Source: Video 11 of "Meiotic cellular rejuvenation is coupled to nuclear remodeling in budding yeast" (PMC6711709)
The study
The authors use time-lapse fluorescence microscopy of diploid budding yeast (SK1 background) going through meiosis and gamete formation, and ask what happens to age-associated material carried by old cells.

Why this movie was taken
It is one of the movies following protein aggregates together with the gamete plasma membranes, which form anew during meiosis II. It follows an aged cell (six generations old) of strain UB11821, with no deletion mutation mentioned, in sporulation medium at 30°C. Hsp104-mCherry, a tagged chaperone, marks protein aggregates; yeGFP-Spo20(51-91) marks the gamete plasma membrane. The caption does not give display colours; from the frames, Hsp104 appears to be green and the membrane marker magenta. Single panel, no printed clock. Live images were generally maximum projections of z-stacks taken every 15 min for 15–18 h; playback is given as 4 time points per second, and the file contains repeated frames. Scale bar 2 µm.

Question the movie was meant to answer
Where is the Hsp104-labelled material relative to the gamete plasma membranes over time, and does its signal change?

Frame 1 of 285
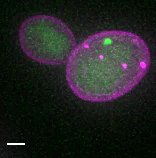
A budding yeast cell starved in sporulation medium replicates its DNA once and then divides its nucleus twice. During meiosis II, secretory vesicles fuse at the cytoplasmic faces of the four spindle pole bodies to start new gamete plasma membranes, which normally extend around the four nuclear lobes and close, leaving some of the mother's contents outside. Hsp104, a disaggregase, binds misfolded protein and so marks the aggregates that old mother cells retain. Spo20(51-91) is a lipid-binding peptide that marks the gamete membranes and also the mother's plasma membrane. The experiment asks whether the aggregate ends up inside or outside the gametes, and whether it persists.

Here the large, presumably aged cell carries a single bright Hsp104 focus near its cortex, over a faint diffuse pool of the chaperone. The smaller adjoining cell has only the diffuse pool, so it shows no detectable aggregate. Spo20 outlines both cells, and in the large cell it also concentrates in four compact puncta. That number fits gamete membranes just nucleating at four spindle pole bodies, around entry into meiosis II, although without a pole or nuclear marker other vesicle clusters remain possible. No membrane encloses any cytoplasm yet, and the aggregate lies apart from all four puncta.

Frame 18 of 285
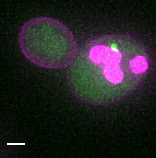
The four gamete membranes are now growing quickly, as secretory vesicles probably keep fusing with them. Each Spo20 punctum first becomes a body about 1 µm wide, then a lobe about 2 µm wide, within roughly half an hour if the playback rate gives two 15 min steps. All four sites grow together, which supports the earlier reading that they are nucleation sites at the spindle poles. Three lobes overlap in projection and one lies apart, so their closure can't be judged.

As they expand, Spo20 fades from the mother's plasma membrane but not from the neighbour's. This argues against general bleaching and suggests the limited lipid-binding peptide shifts onto new membrane, though a focus change could contribute. The neighbour forms no gamete membranes.

The Hsp104 aggregate persists and now abuts one lobe. Most of it projects beyond the membrane toward the mother's cortex, so it is probably outside, but the overlap could hide partial enclosure.

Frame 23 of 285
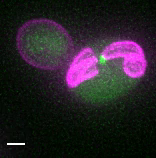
The gamete membranes have lengthened from compact lobes into hollow, tube-like sacs, probably within one 15 min step. Spo20 now marks bright edges around dimmer interiors. The sacs appear as two overlapping pairs on opposite sides of the mother, and the clearest curves for roughly 5 µm. This elongated stage is typical of anaphase II, when each membrane is thought to extend around a nuclear lobe behind a leading-edge protein coat. Vesicle fusion probably drives the growth, and Spo20 is now barely detectable on the mother's plasma membrane. Projection hides whether the mouths are open, so I can't call closure.

The aggregate persists as one focus and has shifted by about 1.6 µm relative to the mother, to the gap between the pairs. It touches the tip of the curved sac, perhaps its leading edge, but most lies beyond it. This strengthens the reading that it is outside. Its inward move could reflect tethering to nuclear material left between the sacs or displacement by their growth; without a nuclear marker, neither can be confirmed.

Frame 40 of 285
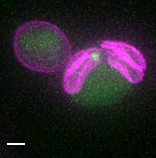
The gamete membranes keep extending as anaphase II probably nears its end, but growth has slowed: over roughly 30 min the sacs reach about 5–6 µm and align in two side-by-side pairs along the mother's periphery. They stay slender. In other work, rounding of the sacs goes with closure of their mouths and follows removal of the leading-edge coat (PMC10890087), so these have probably not closed. Much of the mother's volume, with its diffuse Hsp104 signal, still lies outside them; the vacuole may contribute to that region.

The aggregate moves with the inner ends of the sacs as they rearrange. In the first step it shifts about 1.2 µm back toward the cortex, staying bright where the two pairs meet; in the second it returns about 0.4 µm, overlaps the inner ends of the opposite pair and dims. This makes my earlier "outside" reading less secure: in projection it may lie beside a mouth, over a sac or just inside one. The dimming could reflect Hsp104 release, early disassembly or defocus, and one step cannot separate these.

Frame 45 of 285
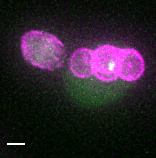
The gamete membranes have probably just closed, which is the cytokinesis that ends meiosis II. Within one 15 min step the slender sacs become rounded profiles roughly 3–4 µm across. In other work, removal of the leading-edge coat protein Ssp1, promoted by the meiotic APC/C activator Ama1, comes before closure, and rounding goes with it (PMC10890087). Closure here is inferred from shape. Three profiles are distinct, and the brighter middle one probably contains two overlapping gametes. Much of the mother's diffuse Hsp104 remains outside them.

The aggregate is again a bright, compact focus, so the earlier dimming was not lasting disassembly and was more likely defocus. It has shifted about 2 µm and now lies over the middle gametes. The mother keeps her size and orientation, so rounding of the gametes, rather than a roll of the whole cell, probably displaced it. In projection it could be inside a gamete, or outside, between or above them.

The adjoining cell abruptly collapses in the same step. Its projected area shrinks by roughly 20–30%, its smooth Spo20 rim gives way to signal through the interior, and both Spo20 and diffuse Hsp104 brighten. Sudden loss of turgor and membrane integrity, probably death, fits better than a focus change, which would not shrink it and brighten both markers.

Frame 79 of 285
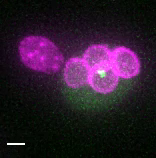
The gametes now stand out as four rounded profiles, each about 3 µm across. Over roughly 1 h, the two that overlapped in the middle slide partly apart, confirming the earlier count. Their shapes stay stable, which supports closure; spore wall assembly normally follows, but no wall marker is present.

The Hsp104 aggregate stays bright, so meiotic divisions and apparent closure have not cleared it. It tracks the junction between the middle gametes and becomes irregular, with part over the overlap and part over one gamete. That fits an aggregate wedged between or above their membranes, but projection still allows inclusion in one gamete. Diffuse Hsp104 persists in the mother's cytoplasm or vacuole outside them.

The collapsed neighbour progressively loses diffuse Hsp104, to about a third within half an hour and about a sixth by the end of the hour. Spo20 stays throughout its interior and gathers into several puncta that don't grow into sacs. Leakage or breakdown of soluble contents from a dead cell is therefore more likely than meiosis II.

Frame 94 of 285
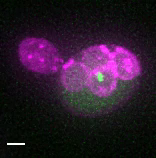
The mother is probably remodelling the membranes around her closed gametes. Within about one 15 min step, the even Spo20 rims thin and bright patches appear beside, between and over the gametes, then change little over the next step. Closure leaves each gamete with its own plasma membrane plus an outer membrane facing the mother's cytoplasm. In other work, the outer one breaks down as the spore wall forms, so the patches may be its collapsing remnants. A faint Spo20 outline also returns at the mother's edge, perhaps as peptide freed from the outer membranes rebinds there. The abruptness could also reflect the onset of mother-cell vacuolar lysis, but there is no vacuole marker and a focus change could contribute.

The Hsp104 aggregate stays bright and becomes more compact, so this remodelling has not yet destroyed it. It now lies more over one middle gamete, yet still touches the junction membranes, leaving inside versus outside unresolved. Diffuse Hsp104 also remains in the mother's compartment, so her contents have not been visibly cleared.

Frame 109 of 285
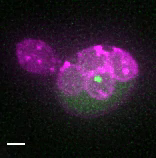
The gametes have settled after the abrupt membrane remodelling. Over roughly 30 min all four keep their size and arrangement, while the Spo20 patches reorganise slowly. Beside the neighbour and between the gametes they become more compact, and over the outermost gamete a broad patch resolves into a small round spot. This fits outer-membrane remnants collapsing into clumps or vesicles, although some spots could be membrane internalised by the gametes. Rims also become less distinct from the gamete interiors, which may reflect peptide coming off membranes or a focus change.

The Hsp104 aggregate remains bright and compact and moves with its middle gamete as the whole group drifts slightly. That suggests it is inside, attached to or trapped against that gamete, but projection cannot separate these.

Diffuse Hsp104 persists in the mother's compartment. Her contents have not been visibly degraded, which weakens my suggestion that the earlier remodelling marked the onset of vacuolar lysis. The collapsed neighbour is essentially unchanged.

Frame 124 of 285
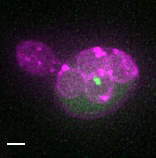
The mother is probably still gathering loose membrane into clumps around her closed gametes. Over about 30 min, the broad Spo20 patch at the gamete junction resolves into small bright spots. The diffuse patch at the far end of the aggregate-associated gamete condenses at that gamete's edge. The round spot over the outermost gamete lasts one step, then disappears or shrinks by the next, so at least some of these bodies are mobile or short-lived. Clumps at gamete edges and junctions favour outer-membrane remnants over internalised membrane, though projection leaves both possible. The gametes keep their size and arrangement.

The Hsp104 aggregate stays bright and similar in size, but lengthens slightly and tilts. It probably turned or was nudged rather than disassembled. It stays over the same gamete near the junction, so whether it is inside remains unresolved.

Diffuse Hsp104 in the mother's compartment is unchanged, within an intact faint Spo20 outline. There is still no sign of her lysis.

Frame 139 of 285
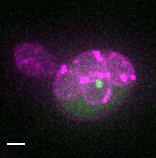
The mother keeps consolidating membrane remnants around her closed gametes. Over about 30 min, the Spo20 clump at the far end of the aggregate-associated gamete spreads into a curved strip along that gamete's surface, facing the mother's compartment. Two round bodies form at the outermost gamete within one step and persist, one of them bulging past its edge. Another clump grows at the junction of the gametes, and the patch between two others becomes a wedge. Material that follows gamete surfaces and fills crevices strengthens the case for outer-membrane remnants over internalised membrane.

The Hsp104 aggregate persists over the same gamete but becomes rounder and somewhat dimmer. Diffuse Hsp104 in the mother doesn't fade to match, which argues against simple bleaching. Early disassembly is possible, but the earlier dimming reversed, so defocus or rotation remains likely. It shifts only about 0.5 µm relative to the gamete, which still doesn't separate inside from pressed against it. The mother's compartment shows no lysis.

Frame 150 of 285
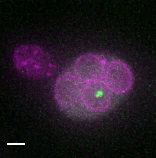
The mother has probably undergone vacuolar lysis, the programmed release of vacuolar hydrolases that digests whatever lies outside the gametes. Within one step nearly all the bright Spo20 clumps disappear, so the gathered membrane remnants were probably broken down or lost their bound peptide. By the next step, about 30 min in total, the mother's Spo20 outline has gone and diffuse Spo20 signal in her compartment has roughly doubled, as expected if internal boundaries have failed and freed GFP spreads. The diffuse signal in the Hsp104 channel there barely changes; it only looks reduced because Spo20 now mixes with it, so it does not report digestion of the chaperone. My frame 94 suggestion of lysis onset was therefore premature. There is no vacuole marker here, but in a companion movie of another aged cell a vacuolar membrane marker disperses in one step, leaving a similar mixed haze.

The four gametes instead become rounder, with sharper Spo20 rims, so their plasma membranes appear to survive. The Hsp104 aggregate becomes more compact with little change in total signal, and now lies clear of the rim within one gamete's profile. In companion movies, an aggregate outside the gametes disappears by this stage, within one to a few steps. Survival here therefore strongly favours inclusion, although a resistant aggregate above or below the gamete could look the same.

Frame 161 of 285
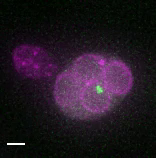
The gametes appear to be settling together in the remains of their lysed mother. Within one step, probably 15 min, their rounded profiles press closer and their Spo20 rims become less crisp, while diffuse Spo20 signal rises over and between them. Probably some peptide has left the membranes, or the gametes have turned so that more membrane overlaps in projection. All four rims survive. The mother's dim haze still mixes both markers, with no recovered outline, which supports lasting loss of her compartments. A Spo20 clump survives at one gamete junction and another broadens, so membrane clearance is incomplete.

The Hsp104 aggregate stays bright, but turns and moves about 0.5 µm within the same gamete's profile, toward the central junction. It could be moving inside that gamete or rolling with it, but its clear separation from the rim has been lost, so inclusion remains favoured mainly by its survival. An aggregate lying above or below the gamete is still possible.

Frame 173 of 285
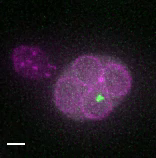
The gametes are repacking inside the remains of their lysed mother, probably as rounded, increasingly stiff cells free to shift or roll once her compartments have failed. Over about 30 min, mostly in the second step, the aggregate-bearing gamete moves outward by nearly 1 µm and the four settle into a compact diamond, filling space previously occupied by the mother's haze. Their Spo20 rims sharpened again in the first step, so the earlier blur was more likely orientation or focus than lasting loss of peptide. The broad junction patch dispersed, while a compact remnant persists and lies about 2 µm deeper between the gametes, assuming it is the same one.

The Hsp104 aggregate stays bright and travels almost the same distance and direction as its gamete, well inside the rim. This strengthens inclusion, although material stuck to that gamete, or a roll of the whole group, could move similarly. Its outline goes from rounded to lobed without fading, which suggests turning rather than disassembly.

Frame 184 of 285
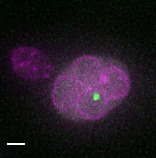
The gametes keep making small packing adjustments inside the lysed mother, probably as loosely held but intact cells. Within one step, probably 15 min, the aggregate-bearing gamete slips sideways by about 0.5 µm toward its neighbour, and the outermost gamete rounds more distinctly. All four Spo20 rims persist, and the mother's mixed haze shows neither recovery nor further clearing.

The Hsp104 aggregate again travels almost as far as its gamete in nearly the same direction, staying inside the rim. The Spo20 remnant at the junction behaves differently: it loosens into a patchy cluster and shifts about 0.4 µm the opposite way, so that it now overlies the outermost gamete. That contrast between debris slipping between the gametes and an aggregate carried with one modestly strengthens inclusion, but a roll of the group could also move material at different depths in opposite directions.

The aggregate goes from lobed to compact without fading, which again suggests turning rather than disassembly.

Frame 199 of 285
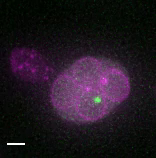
The gametes have largely settled within the lysed mother, with only minor repacking over about 30 min. In the first step the outermost gamete and the Spo20 remnant beside it shift by roughly 0.3–0.5 µm in the same direction, while the aggregate-bearing gamete and its Hsp104 focus barely move. In the second step the remnant tightens into a compact spot. The small Spo20 spot at the central junction persists too, so clearance of membrane debris has slowed or stalled. All four rims remain, though some are less distinct against diffuse Spo20 signal, as happened reversibly before, so orientation or focus is the likelier cause.

The Hsp104 aggregate stays bright, turns slightly, and moves about 0.3 µm deeper into its gamete's profile while that gamete's rim stays nearly still. It could be moving inside the cytoplasm or rolling with the gamete. Because the remnant can also travel with a gamete, my frame 184 contrast is weaker evidence for inclusion; the aggregate's long survival after lysis still favours it.

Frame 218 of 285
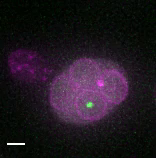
The gamete holding the Hsp104 aggregate is probably intact and turning, or the aggregate is moving within its cytoplasm. Over about 45 min the aggregate travels roughly 1 µm, from near the inner rim to the gamete's centre, while that gamete's outer rim barely moves. Its Spo20 rim can now be followed as a nearly complete circle, including the side facing its sisters, with the aggregate in the middle. This is the clearest view so far favouring inclusion, although an aggregate stuck above or below the gamete could look the same in projection.

The aggregate becomes lobed and dimmer, then compact and bright again, so orientation or focus explains the dip better than disassembly.

The small Spo20 spot at the central junction appears to slip about 1.7 µm between gametes in the first step, if it is the same body, then fades almost completely. The larger remnant persists beside the outermost gamete. Debris clearance is therefore slow and uneven rather than fully stalled, as I suggested at frame 199.

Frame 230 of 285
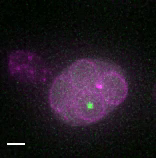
The four gametes are nearly at rest in their lysed mother, with one small repacking movement in what is probably a single 15 min step. The outermost gamete and the compact Spo20 remnant beside it shift together by roughly 0.2–0.4 µm, as they did before, so that debris is probably wedged against or stuck to this gamete. The faint Spo20 spot at the central junction is no longer distinguishable, which fits slow, uneven clearance. Small patches appear along the edge of the gamete nearest the neighbour; they could be other remnants or membrane brought into view by a slight roll.

The Hsp104 aggregate stays bright and compact and moves only about 0.1 µm, still well inside its gamete's profile. That gamete's rim is less complete on the side facing its sisters, while the edge toward the outermost gamete remains clear, probably from turning or focus. Inclusion remains favoured, but this step adds little to it. About 2.5 h after the probable vacuolar lysis there is still no abrupt loss of the aggregate.

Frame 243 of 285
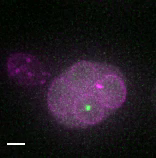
The four gametes are almost stationary in the lysed mother. Over about 30 min the gamete group, the aggregate and the collapsed neighbour shift together by roughly 0.3 µm, so most of this motion is drift of the whole field rather than repacking.

The Hsp104 aggregate stays bright, becoming briefly wedge-shaped and then compact, which again suggests turning rather than disassembly. Its gamete's Spo20 rim blurs in the first step, then reappears as a faint circle around the aggregate, including the side facing its sisters. The aggregate is still near the centre, so inclusion remains favoured, though projection still can't exclude material above or below.

The Spo20 remnant rounds up, then elongates, its tip overlapping the edge of the outermost gamete. It ends about 0.3 µm out of step with the group, so it is more likely loosely wedged than firmly stuck as I suggested at frame 230. The small patches on the gamete nearest the neighbour fade in the first step, through either a slight roll or clearance.

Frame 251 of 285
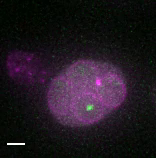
The gamete carrying the Hsp104 aggregate is probably turning slightly in place within the lysed mother, while the others remain nearly at rest. In a single step, probably 15 min, its Spo20 rim becomes a more complete circle, including the sides facing its sisters, and the aggregate again lies near the centre. This fits the favoured reading that the gamete encloses the aggregate, although projection still cannot exclude material above or below it.

The aggregate moves only about 0.2 µm and changes from compact to slightly elongated without obvious dimming, so it has probably turned rather than been disassembled.

The Spo20 remnant shortens into a compact body and moves about 0.4 µm along the edge of the outermost gamete, away from the aggregate. That gamete barely moves, which supports loose wedging over firm attachment. Its inner rim becomes less distinct, probably through a small roll or focus change. The remnant's persistence shows that debris clearance is still incomplete.

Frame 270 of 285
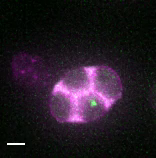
The mother has abruptly collapsed around her four gametes, probably by losing turgor and the fluid that filled the space between them. Within one step, probably 15 min, her projected area shrinks by about a fifth, and bright signal in both channels fills her compartment between the gametes, then changes little for two steps. Because the gametes keep roughly their size, the loss falls on the space between them, so concentration of what remains there could explain much of the roughly twofold brightening. Autofluorescent digestion products, or acid-quenched GFP recovering as pH rises, could add to it. The Spo20 outline and clumps were lost 3.5 h or more earlier, which makes this a later, separate stage from the probable vacuolar lysis at frame 150. The neighbour also shrank and brightened in both channels at frame 45, so such a collapse is not specific to cells with gametes.

The gametes remain dark, packed profiles, so they exclude this material. The Hsp104 aggregate stays bright inside one, moving roughly 0.4 µm toward the junction in the last step. Since little maternal material overlies that gamete, inclusion is now strongly supported. The compact Spo20 remnant is lost or masked by the bright surroundings.

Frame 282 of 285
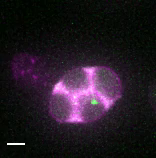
The system has reached a near-steady end state: four gametes packed inside a collapsed mother whose contents are no longer visibly changing. Over what is probably a single 15 min step, the collapsed mother keeps her size, and the bright two-channel material stays confined to the wedges between the gametes. It neither leaks out nor enters their interiors, which suggests that the old mother cell wall holds it in while the gamete walls and membranes keep it out. The boundary of the aggregate-bearing gamete becomes slightly clearer toward its sisters, through a small roll or further settling of the material.

The Hsp104 aggregate moves only about 0.2 µm and flattens from a compact block into a short wedge without clear fading, so it has probably turned. It remains bright in that gamete's dark interior after the mother's collapse, which keeps inclusion strongly supported. In aged yeast generally, such aggregates are usually left outside and lost at lysis, so this one probably escaped that route. Whether the gamete later dissolves it lies beyond this movie.

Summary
A starved yeast cell builds gamete membranes by vesicle fusion during meiosis II, then breaks down what they leave outside. Times assume about 7.5 file frames per 15 min step. At the start, four Spo20 puncta, probably at the spindle poles, lay apart from one cortical Hsp104 aggregate. The puncta became elongated sacs by about 0.8 h and rounded abruptly at about 1.5 h, which suggests closure. The adjoining cell collapsed in that same step. At about 3 h Spo20 became patchy, probably as the gametes' outer membranes broke down, and the patches gathered into clumps. At about 4.8–5 h the clumps and the mother's Spo20 outline vanished and diffuse Spo20 filled her compartment, while the gametes kept their rims. I read this as vacuolar lysis. There is no vacuole marker here, but a companion movie with one shows a similar loss of boundaries. The diffuse signal in the Hsp104 channel did not fall at that point. At about 8.5 h she shrank by about a fifth in one step, and bright two-channel material filled the spaces between gametes until the end, about 9.3 h. The aggregate persisted throughout.

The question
The movie answers this partly for position and fairly clearly for persistence. The aggregate starts apart from the membranes (frame 1), lies near the sac tips or mouths (frames 23–40), overlaps two gametes after apparent closure (45–79), then sits within one gamete's rim (150), close to its centre by 218. After the mother's collapse it remains in that gamete's dark interior (270, 282). In companion movies, one of them the same strain, an aggregate outside the gametes disappears by the time of lysis, so survival adds to the case. Inclusion is strongly supported, but projection cannot exclude material above or below, and the moment of entry is unresolved. The Hsp104 signal dips and recovers several times, probably through orientation or focus. Before the collapse its total drifts down by roughly a third over 8 h, with no abrupt loss; bleaching could contribute, and display saturation of its core makes this approximate. One cell cannot show how often this happens.

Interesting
1. The aggregate apparently entered a gamete after lying near the sac mouths; it shifted about 2 µm onto the middle gametes in the step when the sacs rounded. It may have failed to stay with excluded nuclear material, or been swept in at closure. Inclusion is likely; the mechanism is a guess. Full z-stacks with nuclear-pore, nucleolar and leading-edge markers could show the route, and germinating that gamete would show whether it clears the aggregate.

2. The mother broke down in two stages, about 3.5 h apart: loss of outline and mixing of her contents, then sudden shrinkage with brightening. The companion cell of the same strain shows the same order, about 4 h apart, and loses its outside aggregate at the first stage. Vacuolar lysis therefore probably comes first and loss of turgor later. I am confident of the sequence, less so of the cause of the second stage. A vacuolar-membrane marker, a pH sensor, unlabelled cells for autofluorescence and protease mutants would test it.

3. The adjoining cell shrank and brightened in both channels in one step, then lost diffuse Hsp104 over about an hour without forming sacs. It probably died, perhaps from starvation or imaging stress; the neighbour in the companion movie forms gametes instead. A viability dye and many attached pairs, with and without illumination, would show how often and why.

